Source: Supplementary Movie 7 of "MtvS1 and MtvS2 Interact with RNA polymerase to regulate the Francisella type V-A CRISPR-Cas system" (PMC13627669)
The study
The authors ask how the bacterium Francisella novicida U112 controls its two CRISPR-Cas systems, type II-B (Cas9) and type V-A (Cas12), in different growth phases and at different cell densities. They tag the proteins fluorescently and compare the parental strain with mutants.

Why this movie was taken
To test a mutant with stop codons in the gene mtvS1 (label "mtvS1 ns") during changes of medium. Live cells carry Cas12 fused to the red protein mCherry2 and sit in a microfluidic plate at 37 °C. Fresh BHI medium flows for 1 h, then filtered spent overnight medium from the parental strain for 4 h, then fresh BHI for 3 h. Images are a merge of phase contrast (cells dark) and the red channel, which reports Cas12-mCherry2; one every 5 min. Three example fields appear to play one after another, numbered at lower left, each with its own clock from 0 to 480 min; the strip also names the medium. Scale bar 1 µm.

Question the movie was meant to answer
What happens to the growth, shape and red fluorescence of these mutant cells, if anything, as the medium is changed?

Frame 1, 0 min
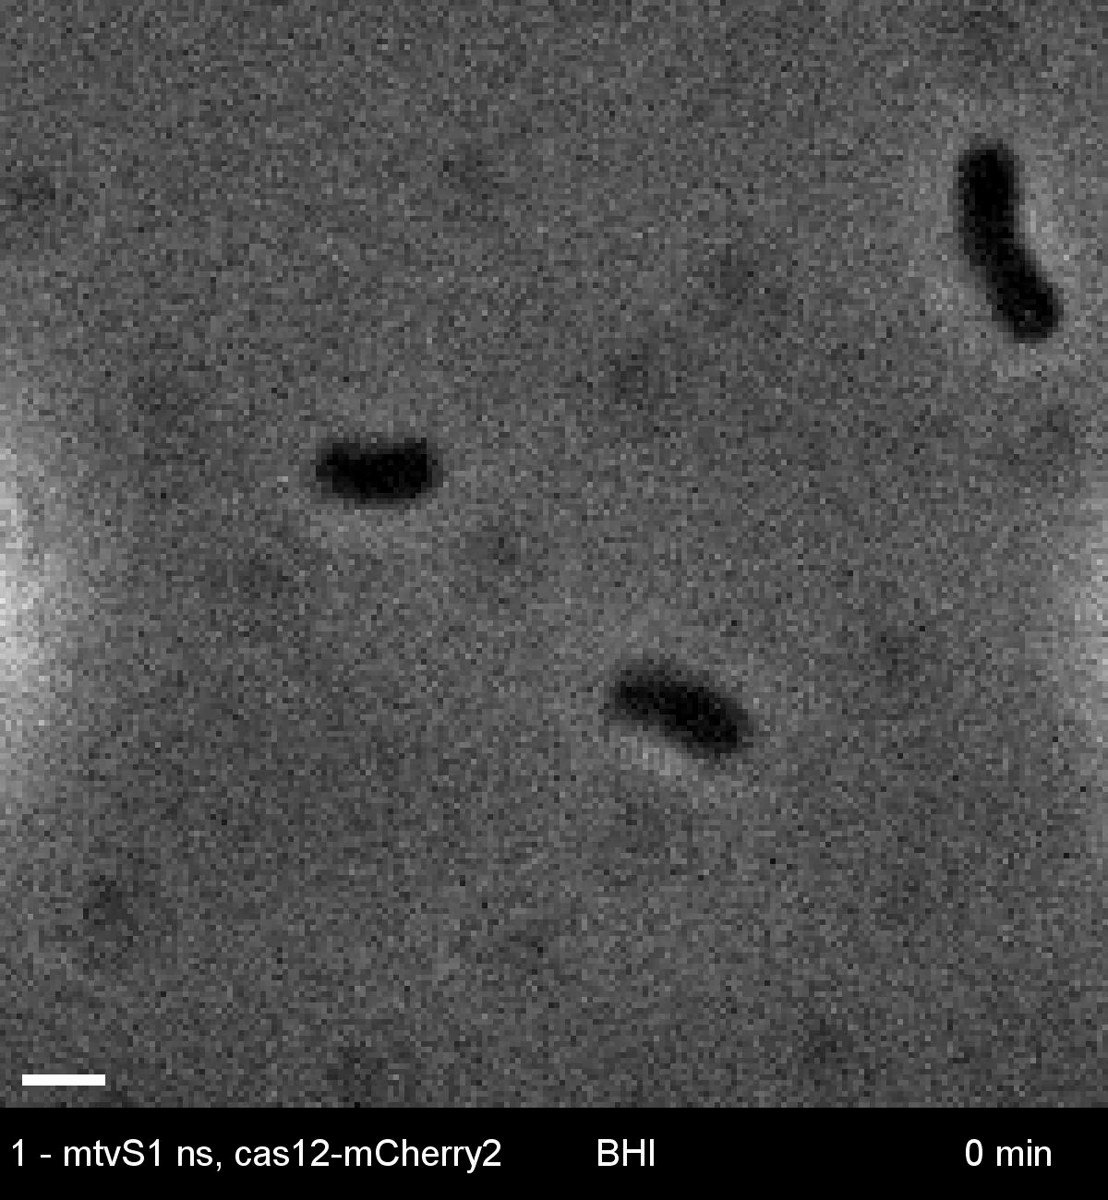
*Francisella novicida* is a small Gram-negative rod that carries two CRISPR-Cas systems. In the type V-A system, Cas12 uses a CRISPR RNA to find and cut matching foreign DNA, such as that of phages or plasmids. Here Cas12 is fused to mCherry2, so red signal reports how much fusion protein a cell holds: synthesis raises it, while growth and division dilute it, and fluorophore maturation delays the readout.

The medium steps mimic a move from plenty to a crowded culture and back. Spent medium is poorer in nutrients and carries whatever the parental cells secreted, so it could act through starvation, pH or a density signal. Stop codons in *mtvS1* should prevent its full product being made, so the test is whether cells still adjust growth and Cas12 without it. A parental comparison is needed to assign any difference to the gene.

At the start of fresh BHI, three separated cells are intact, dense rods. Two are about 1.5–2 µm long; the third is nearer 2.5 µm and gently bent, probably further through its cell cycle, though no clear constriction shows. None has red signal above background, so Cas12-mCherry2 is low or below detection at this display setting. One frame cannot show whether they are growing.

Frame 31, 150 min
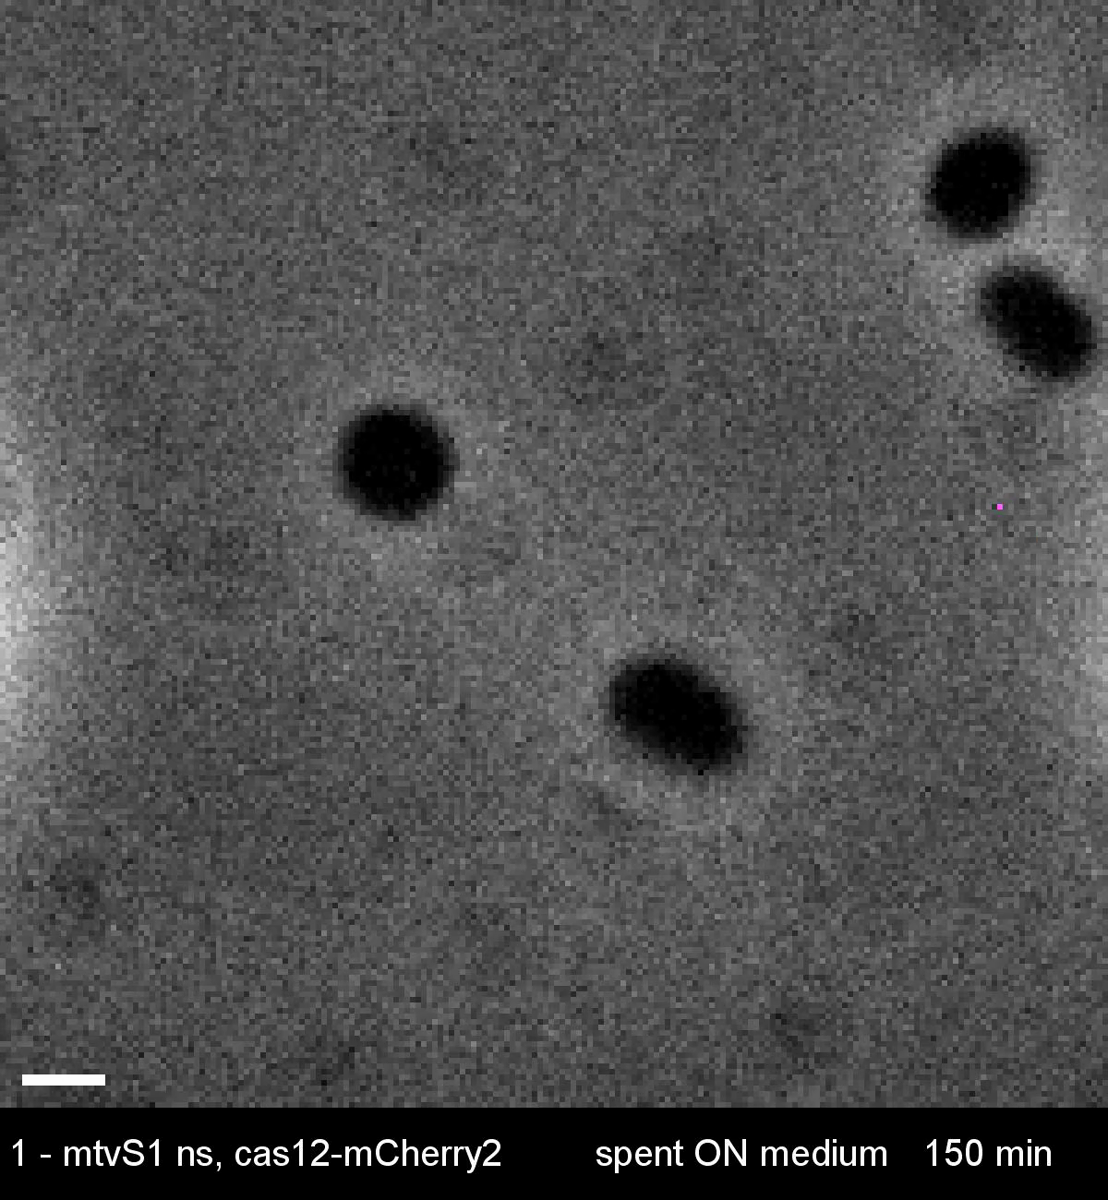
In fresh BHI the mutant cells grow and divide. The long bent rod constricts at mid-cell by 25 min and is two daughters by 50 min, confirming it was late in its cycle, while the other two rods lengthen and one is deeply waisted by 55 min.

Spent medium then collapses rod shape within one five-minute interval. At 60 min all four cells are still rods about 0.7–0.8 µm wide, although the deep waist has already relaxed, so that division probably aborted. By 65 min all are shorter and about 0.9–1.1 µm wide; the once-waisted rod goes from about 2.7 to 2.0 µm long. Rounding then slows: one cell is nearly spherical by 125 min, one daughter is almost round by 150 min, and two remain oval.

This first step is too fast to need growth, and each outline's area barely changes, so the existing wall probably yields and turgor rounds it. Wall cutting, an osmotic shift or a pH effect could all do this. No cell enlarges or divides afterwards, and all stay dense and unlysed.

Cas12-mCherry2 remains undetectable after about 90 min in spent medium, so these cells sense the change without visibly accumulating Cas12.

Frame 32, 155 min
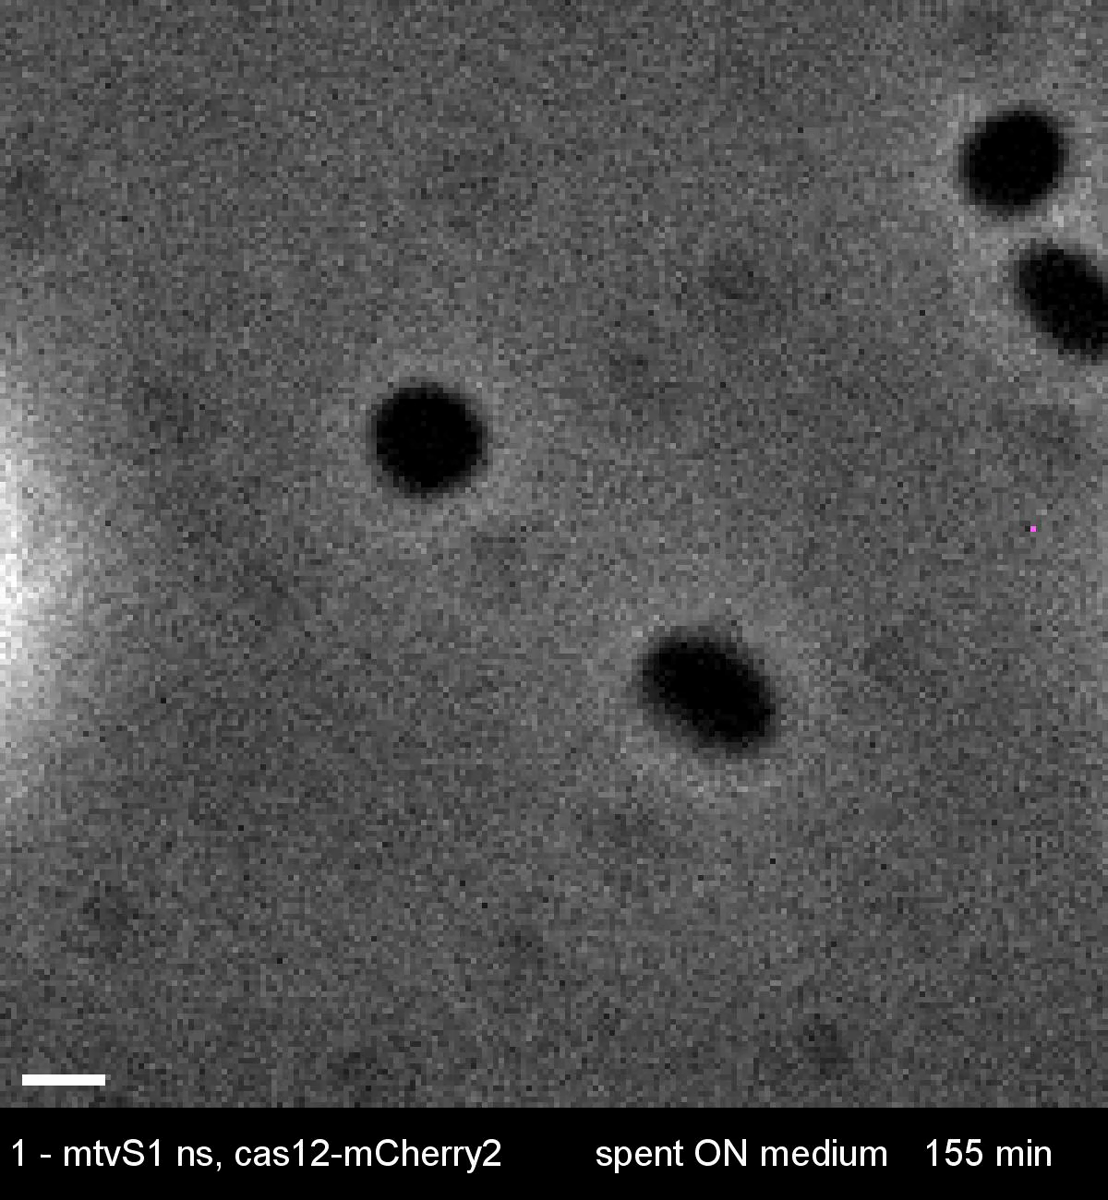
The mutant cells hold steady over these five minutes, about 95 min into spent medium: none divides, elongates or lyses. The nearly spherical cell stays about 1.4 µm across, its almost-round neighbour is unchanged, and the other two keep their oval outlines, although one is now partly cut off by the field edge. All four shift together by the same amount, which is stage or image drift rather than motility.

This fits the slow phase of rounding, in which the wall probably changes little from one frame to the next because growth has largely stopped. The cells stay dense, so their envelopes appear intact, but density alone cannot show whether they are dormant or still metabolically active.

Cas12-mCherry2 is still undetectable in every cell; the lone red pixel lies outside them and shifts with the image, so it is not evidence of expression.

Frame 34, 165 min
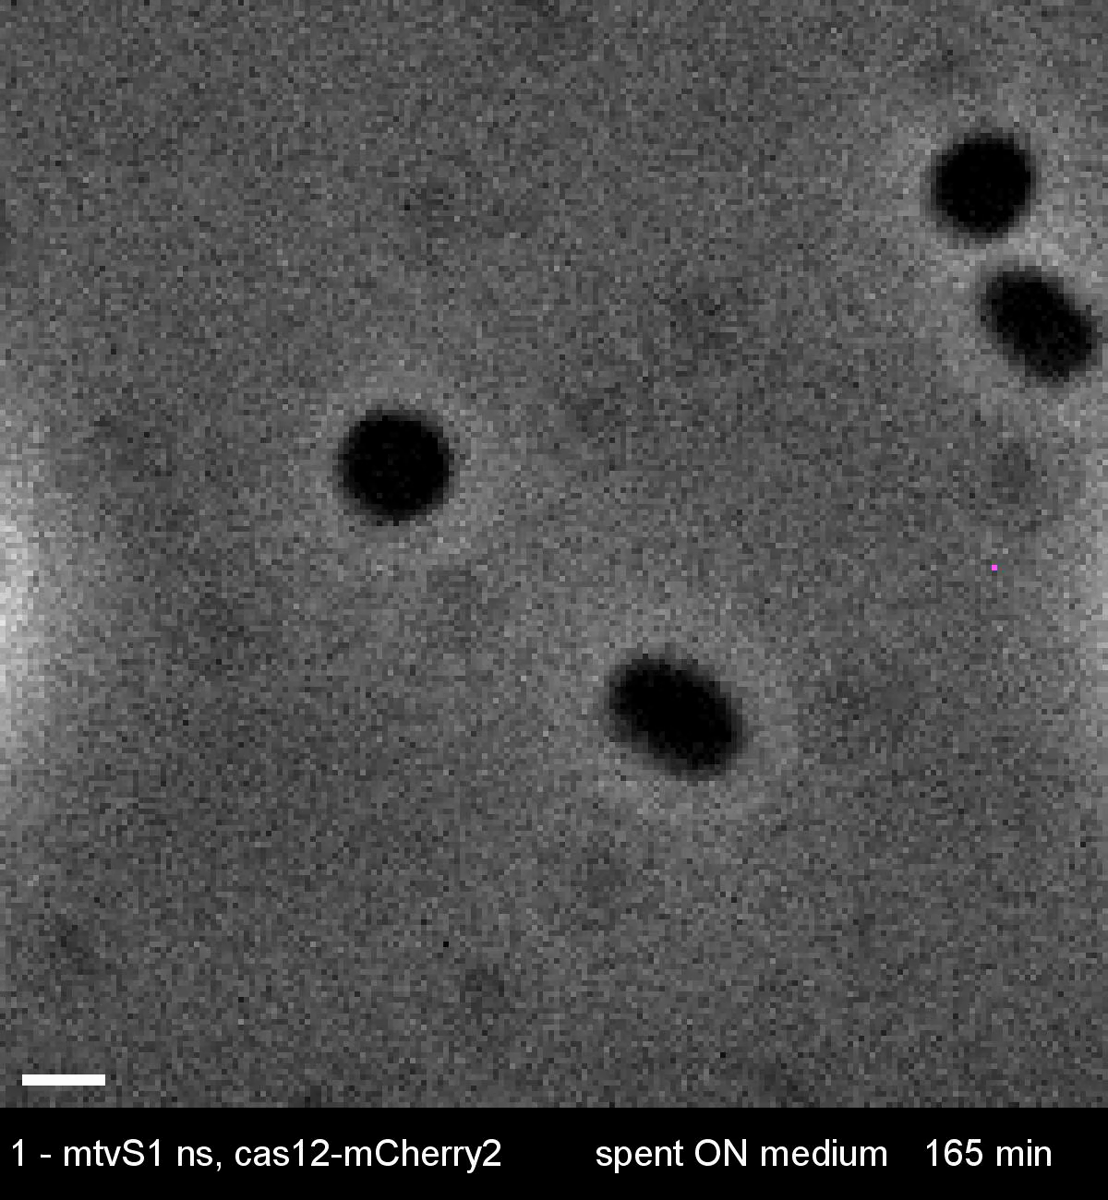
The mutant cells remain arrested about 105 min into spent medium: over these ten minutes none divides, elongates or lyses. Rounding has not stopped, though. The almost-round daughter goes from about 1.31 by 1.13 µm to 1.26 by 1.17 µm, while the near-spherical cell keeps its diameter of about 1.3 µm. That daughter's oval sister, now wholly in view, is about 1.5 µm long and 1 µm wide, without a waist, and the other oval cell is much the same as before. All four shift together and keep their spacing, so the displacement is not motility.

That two ovals persist beside two rounder cells suggests that each cell yielded to a different extent in the first minutes and is now relaxing slowly from there. Probably little new wall is being made, so what continues is a gradual give in the wall already present.

Cas12-mCherry2 stays below detection in every cell. With growth stopped, dilution by division can no longer explain this, so net accumulation must be very low at this display setting.

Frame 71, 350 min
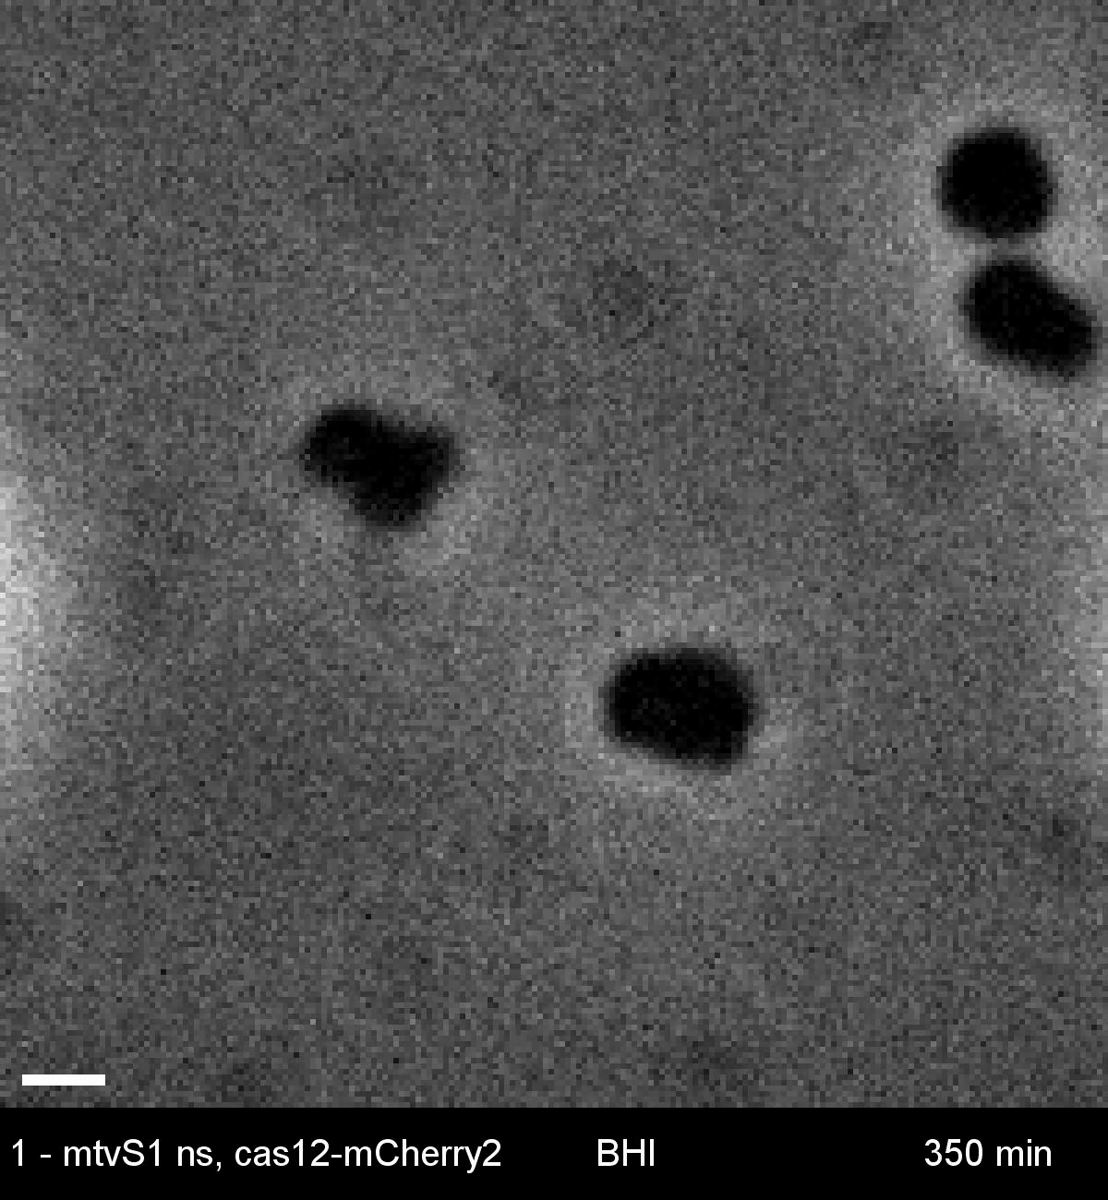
The arrested mutant cells were alive: once fresh BHI returns at about 300 min, all four begin to change shape or enlarge. During the rest of spent medium none divides or lyses, but both ovals go on widening and rounding until 290 min, the larger from about 1.7 by 1.2 µm to 1.5 by 1.3 µm, with almost no change in outline area. The wall or its mechanics therefore kept changing slowly without growth.

Recovery is quick and uneven. The near-spherical cell is notched by 315–320 min and by 350 min has three blunt lobes. The oval daughter pushes out a narrower end, its round sister swells slightly, and the other oval broadens with bulging, uneven sides. Probably wall synthesis restarts at a few sites, because a sphere offers no clear long axis to guide elongation or division; in *Bacillus subtilis*, round cells likewise regrow rods from small local bulges [PMC5854468]. The clefts could be division furrows or gaps between outgrowths, and no separation is visible yet.

Cas12-mCherry2 stays undetectable throughout, so four hours of spent medium produced no visible accumulation.

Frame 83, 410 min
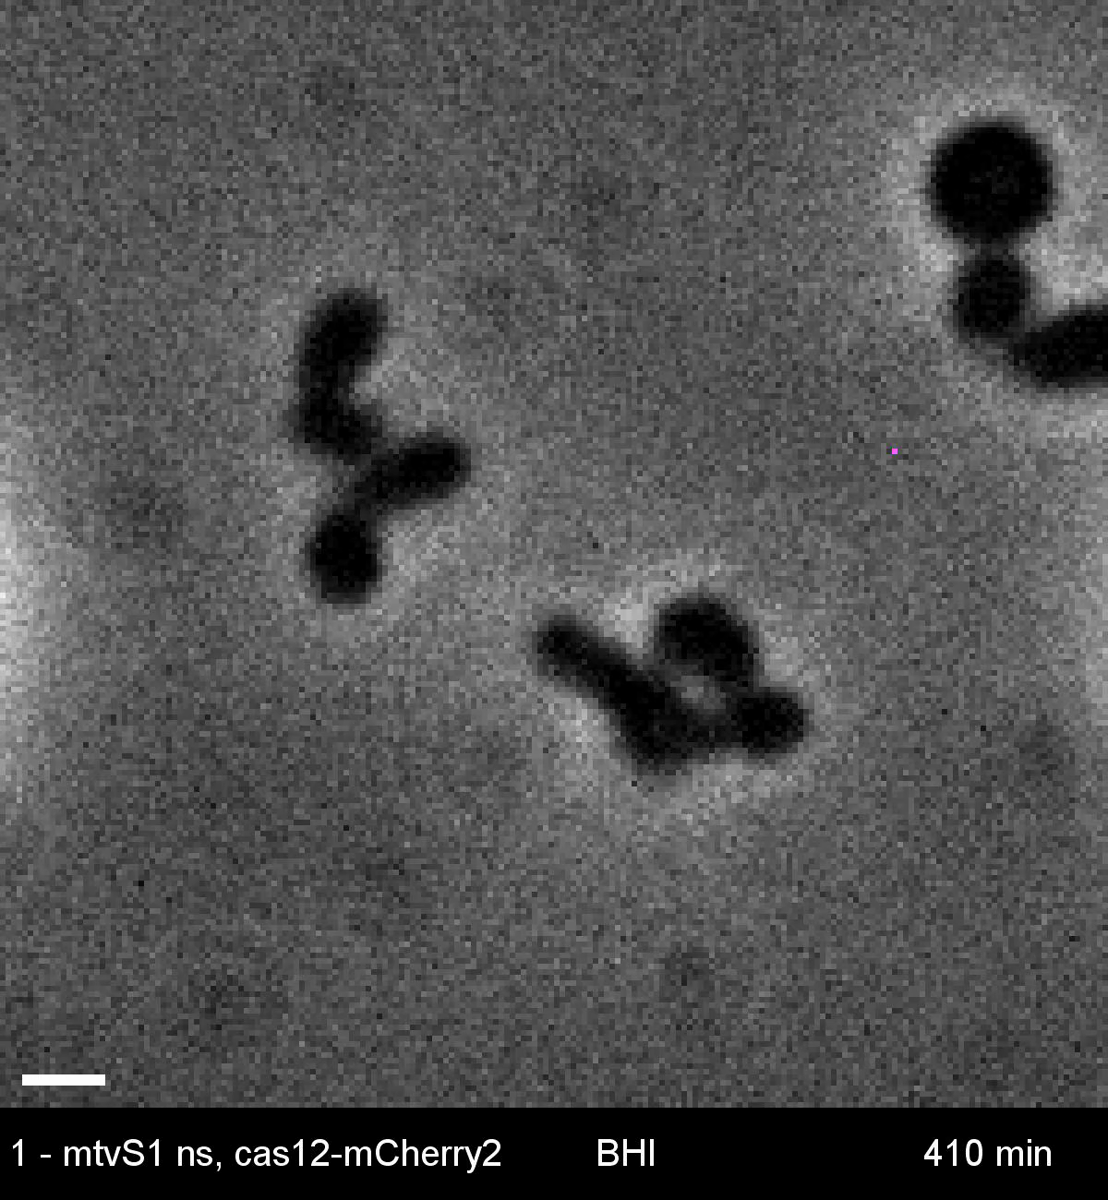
Recovery now reaches division: in fresh BHI, three of the four mutant cells turn their misshapen bodies back into narrower rods, supporting division furrows for at least some of the earlier clefts. The three-lobed cell splits by about 365–370 min, leaving one round product with a paler centre and one short rod. The round product becomes a rod within about 15 min, too fast for growth, so it was probably a rod seen end-on that tipped over. By 410 min both are bent and waisted. The oval daughter lengthens, kinks and pinches into an oval part and a rod, though the end of the rod leaves the field. The other oval folds into lobes; between 390 and 410 min the cluster opens and a narrow arm swings out, again faster than growth alone would allow, and which parts have separated is unclear.

The new arms are about 0.7–0.9 µm wide, so directed sidewall synthesis has probably resumed. The round sister only enlarges, from about 1.2 to 1.4 µm since fresh BHI returned, showing that growth can proceed without visible division, perhaps because its axis or division site is not yet set.

Cas12-mCherry2 remains undetectable in the cells; dilution could now help keep it low.

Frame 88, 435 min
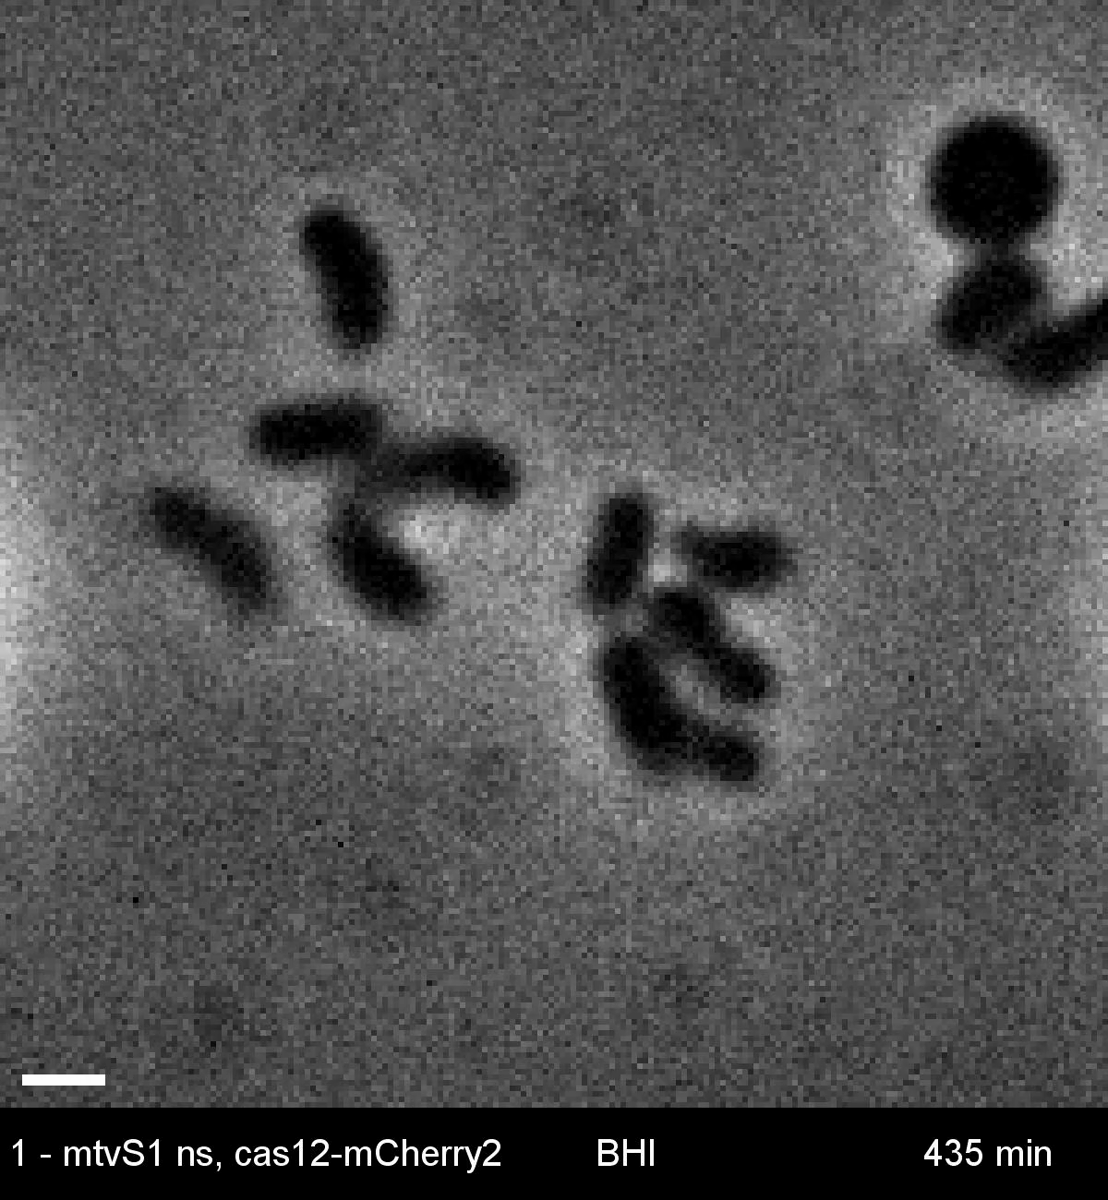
The recovering mutant cells now divide in quick succession, and their progeny regain rod form. One waisted product of the former three-lobed cell separates by 415 min. Its freed daughter lengthens from about 1.3 to 1.7 µm by 435 min at a width near 0.7 µm, so growth now goes mainly into length. Its bent neighbour becomes two rods still linked by a thin neck, probably a late division. In the lobed cluster, an end lobe probably detaches at about 420 min; the arm pinches, hinges away and becomes a separate short rod. Two remaining bodies have waists, confirming that several clefts were furrows. One extra rod appears suddenly at 425 min, so it probably drifted in and is not progeny.

The round sister stays spherical, about 1.5 µm across, while the oval beside it becomes a rod. Recovery of the division axis thus differs even between siblings.

Cas12-mCherry2 remains undetectable, including in the new rods.

